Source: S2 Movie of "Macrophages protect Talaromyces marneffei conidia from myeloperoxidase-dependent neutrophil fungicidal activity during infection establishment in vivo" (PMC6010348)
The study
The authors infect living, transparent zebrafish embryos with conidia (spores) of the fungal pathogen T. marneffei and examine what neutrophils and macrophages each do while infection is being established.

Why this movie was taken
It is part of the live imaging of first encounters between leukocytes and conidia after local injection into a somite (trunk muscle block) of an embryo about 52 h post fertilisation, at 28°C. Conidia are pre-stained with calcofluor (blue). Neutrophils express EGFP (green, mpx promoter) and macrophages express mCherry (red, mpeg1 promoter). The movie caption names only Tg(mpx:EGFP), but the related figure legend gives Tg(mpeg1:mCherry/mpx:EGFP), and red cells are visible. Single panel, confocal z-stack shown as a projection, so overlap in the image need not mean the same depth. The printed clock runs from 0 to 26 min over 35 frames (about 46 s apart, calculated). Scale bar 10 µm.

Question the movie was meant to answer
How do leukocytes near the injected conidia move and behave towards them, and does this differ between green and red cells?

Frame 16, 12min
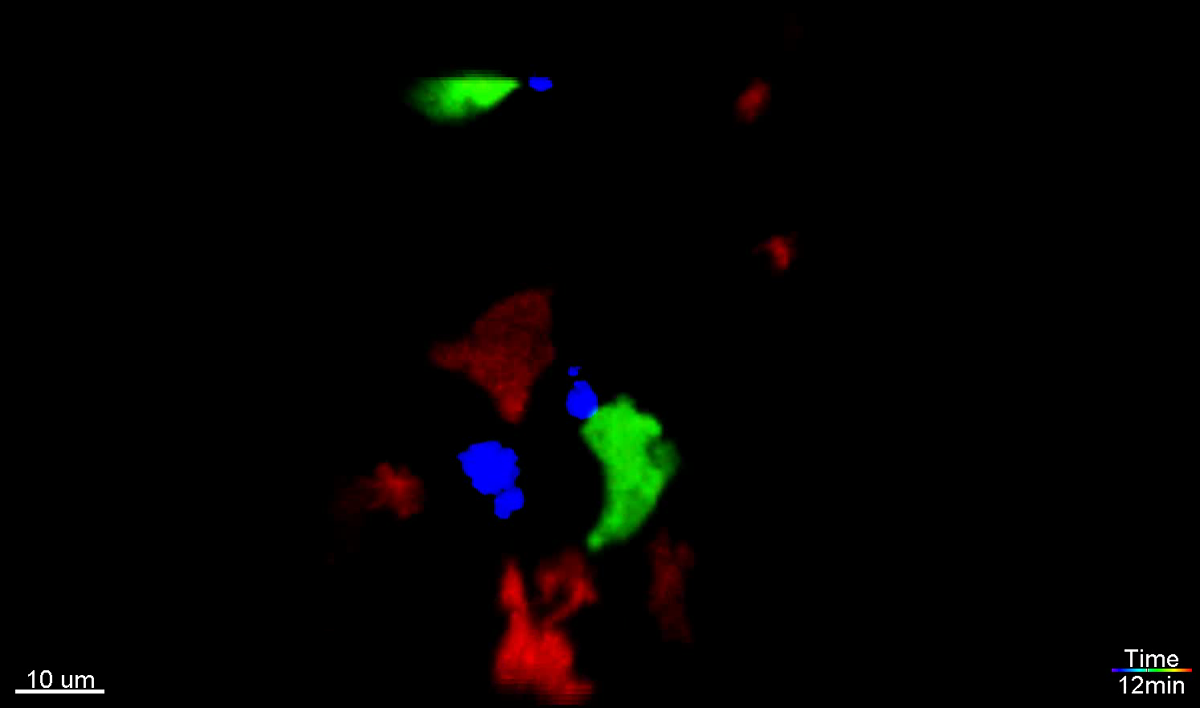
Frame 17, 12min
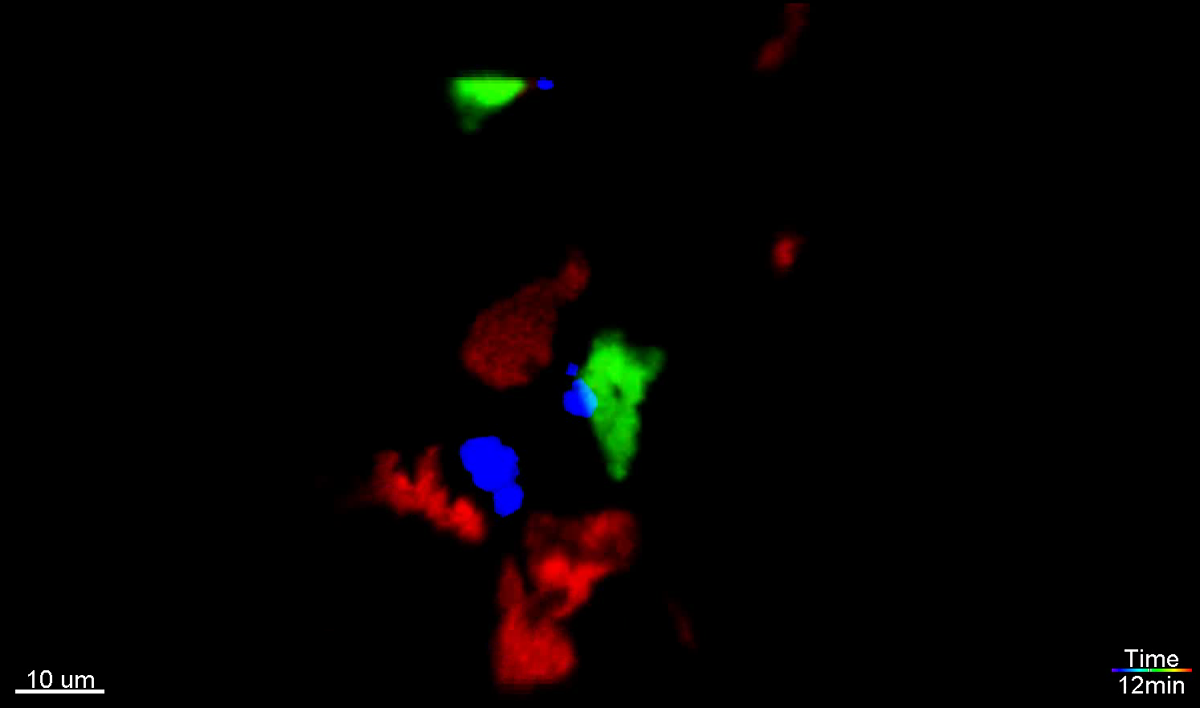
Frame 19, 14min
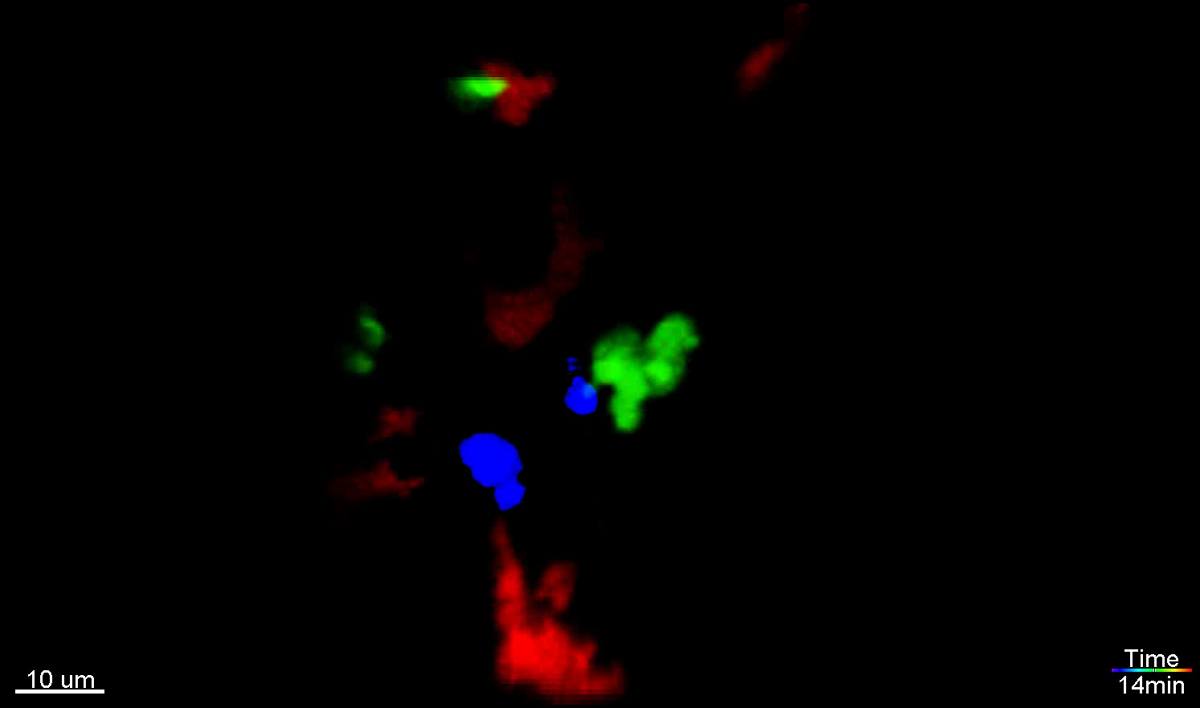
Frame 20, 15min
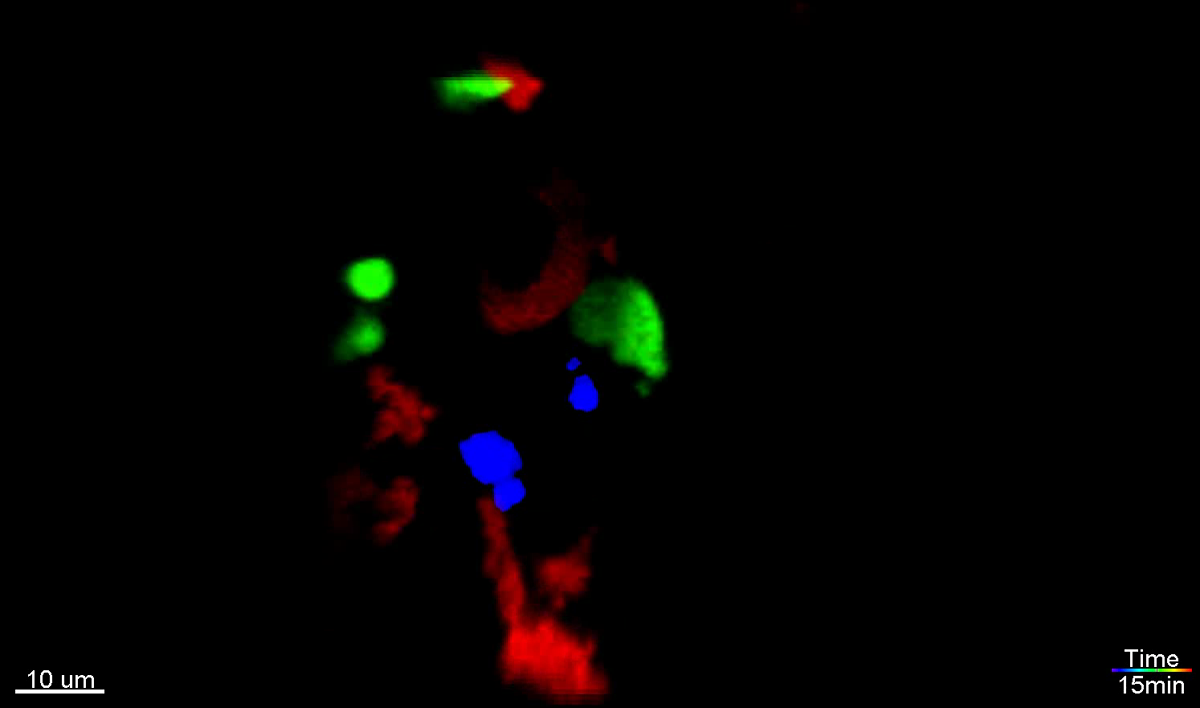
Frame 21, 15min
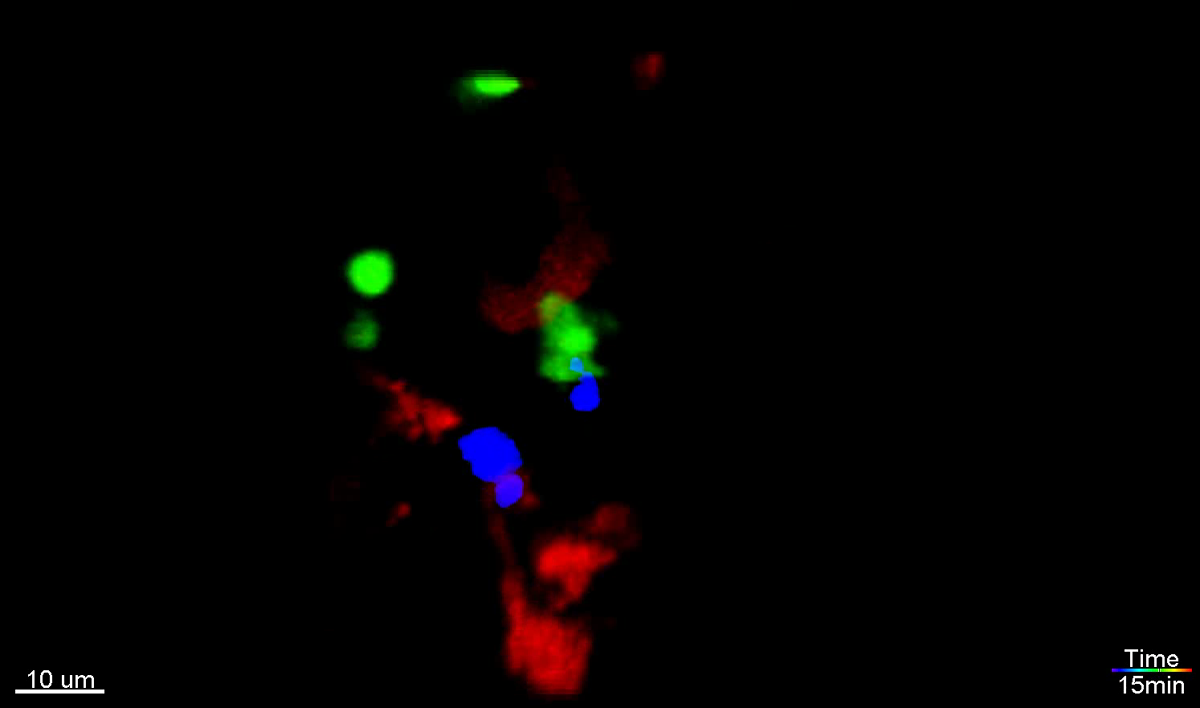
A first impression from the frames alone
Neutrophil touches and releases a conidium, then returns about a minute later and captures it. Frames show EGFP touching the spore at 12 min, overlapping about half of it, and leaving it fully clear at 15 min (frame 20). The cell returns in the next interval, covers spore and satellite by 16 min and surrounds the calcofluor by 20 min. Inference: the first touch may have primed the cell or deposited opsonin, or the receptor threshold was only reached on the second visit. First contact not committing the cell would change how contact and uptake rates are scored. A first pass at another depth remains possible.

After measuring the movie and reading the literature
Immune cell leaves a spore, then takes it
In one recording of a living zebrafish, one neutrophil touched a fungal spore for about two to three minutes, drew back so that its glowing body was clear of it for one frame, then came round from another side and took it in; nothing shows that the first touch prepared the cell or the spore.

Two tests that matter most could not be run: the depth of cell and spore in frames 17-20, and uptake rates on first and repeat contacts. What follows is one event, in one cell, in one recording.

Neutrophils crawl through injected tissue and meet many spores; does touching one mean eating it? Here a neutrophil overlaps a clump of Talaromyces conidia for about three minutes and leaves without it. It then meets a single conidium. Its EGFP touches at frame 16, covers a third to a half at frame 17, shrinks to a thin tip at frame 19 and stands 3-4 µm clear at frame 20. It touches again at frame 21, covers the conidium from frame 22 and later carries it away. The first reader's description holds, but the separation is one frame long and this was not the cell's first meeting with conidia.

Was the first touch real? For frame 16 the paper answers: the side views in Fig 4D show spore and cell at shared depth. The spore's slight displacement while touched gives mixed evidence: the x shift recovers at frame 20, the y shift does not, and one frame depends on threshold. Cytosolic EGFP cannot reveal a bare membrane thread, so complete detachment is inferred, although no link appears at high gain.

S3 proved to be the same recording at lower magnification: 11 of 11 tested frames match. It is therefore no replicate, but it excludes a faulty frame and shows a further conidium hidden in S2. The retreating cell is 1.4 µm from that conidium at frame 20, overlaps it at frame 21, and reaches the target next. The "return" looks like a turn within a small row of conidia rather than a renewed search.

Counts do not favour priming. In S2, one of three neutrophil-target pairs ended in capture; the upper neutrophil touched its conidium repeatedly without visible capture, at the edge of the volume. The S1 contact also ended without capture. In S3, 3 of 35 ended bouts were soon followed by strong overlap, one being this event, but green overlaps shifted positions as often as real spores, so those bouts prove little. Ordinary probing is the simplest account; its cause is inferred.

The paper shows the touch and the capture, at 12 and 16 min, but skips the gap, and the passages read do not discuss it. Timing of fungal uptake from first contact is already published. What is left is one example of contact without commitment, and no mechanism.

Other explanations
1) No full detachment: an EGFP-poor thread kept hold at frame 20, making one engagement with a pivot. About 12%. For: contact at frame 19 is already one thin protrusion; the gap lasts one frame; EGFP is cytosolic. Against: no link at gain 5. Not excluded. 2) First pass at another depth. About 8%. Against: shared depth at frame 16 in Fig 4D. For: no side views of frames 17-20, and the displacement test is mixed. 3) Priming, opsonin or a receptor threshold reached by the first touch. About 5%. For: order of events only. Against: earlier overlap with the clump makes a naive first touch unlikely if that contact was real in depth; the upper neutrophil's repeat touches and the S1 returns gave no capture; no activation or opsonin readout. The needed test, capture rate on first versus later contacts, cannot be run on these projections. 4) A different neutrophil returned. About 2%; no other green cell is near. 5) Display, dropped-frame or compression fault. About 1%; a second rendering agrees.

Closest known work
Nearest opened: PMC6010348 (source; passages and Fig 4): shows the contact and capture frames of this very event; what is left is only the one-frame separation between them. PMC3305454 (opened by keyword): times macrophage engulfment of Candida from established contact in vitro (mean 6.7 min, wild type), so contact and uptake are already separate stages; different cell and fungus; no release and return in passages read. PMC6746390 (opened by keyword): same group's neutrophil-to-macrophage shuttling of conidia; concerns events after neutrophil uptake. PMC8302578 (opened by keyword): neutrophil speed near Leishmania and capture; no release and return in passages read. Search results only, not opened: PMC3809565, PMC12077120, PMC6091969, PMC6520444. No paper found compares capture on first and repeat contact by one neutrophil; ten searches do not establish absence.

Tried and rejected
Gap at four EGFP thresholds: the frame 20 gap survives. Gain-5 search for a green bridge: none. Conidium displacement as a contact test: mixed, not relied on. S3 as a replicate: rejected, same recording. A first registration attempt gave low correlations because its search landed in the wrong part of the field; the restricted search worked. S3 bouts as proof of contact: rejected, shifted positions overlap as often. S1 automated distances are incomplete after frame 19; images were used for frames 10-21. Could not be run: z-distance in frames 17-20 and first-versus-repeat capture rates.

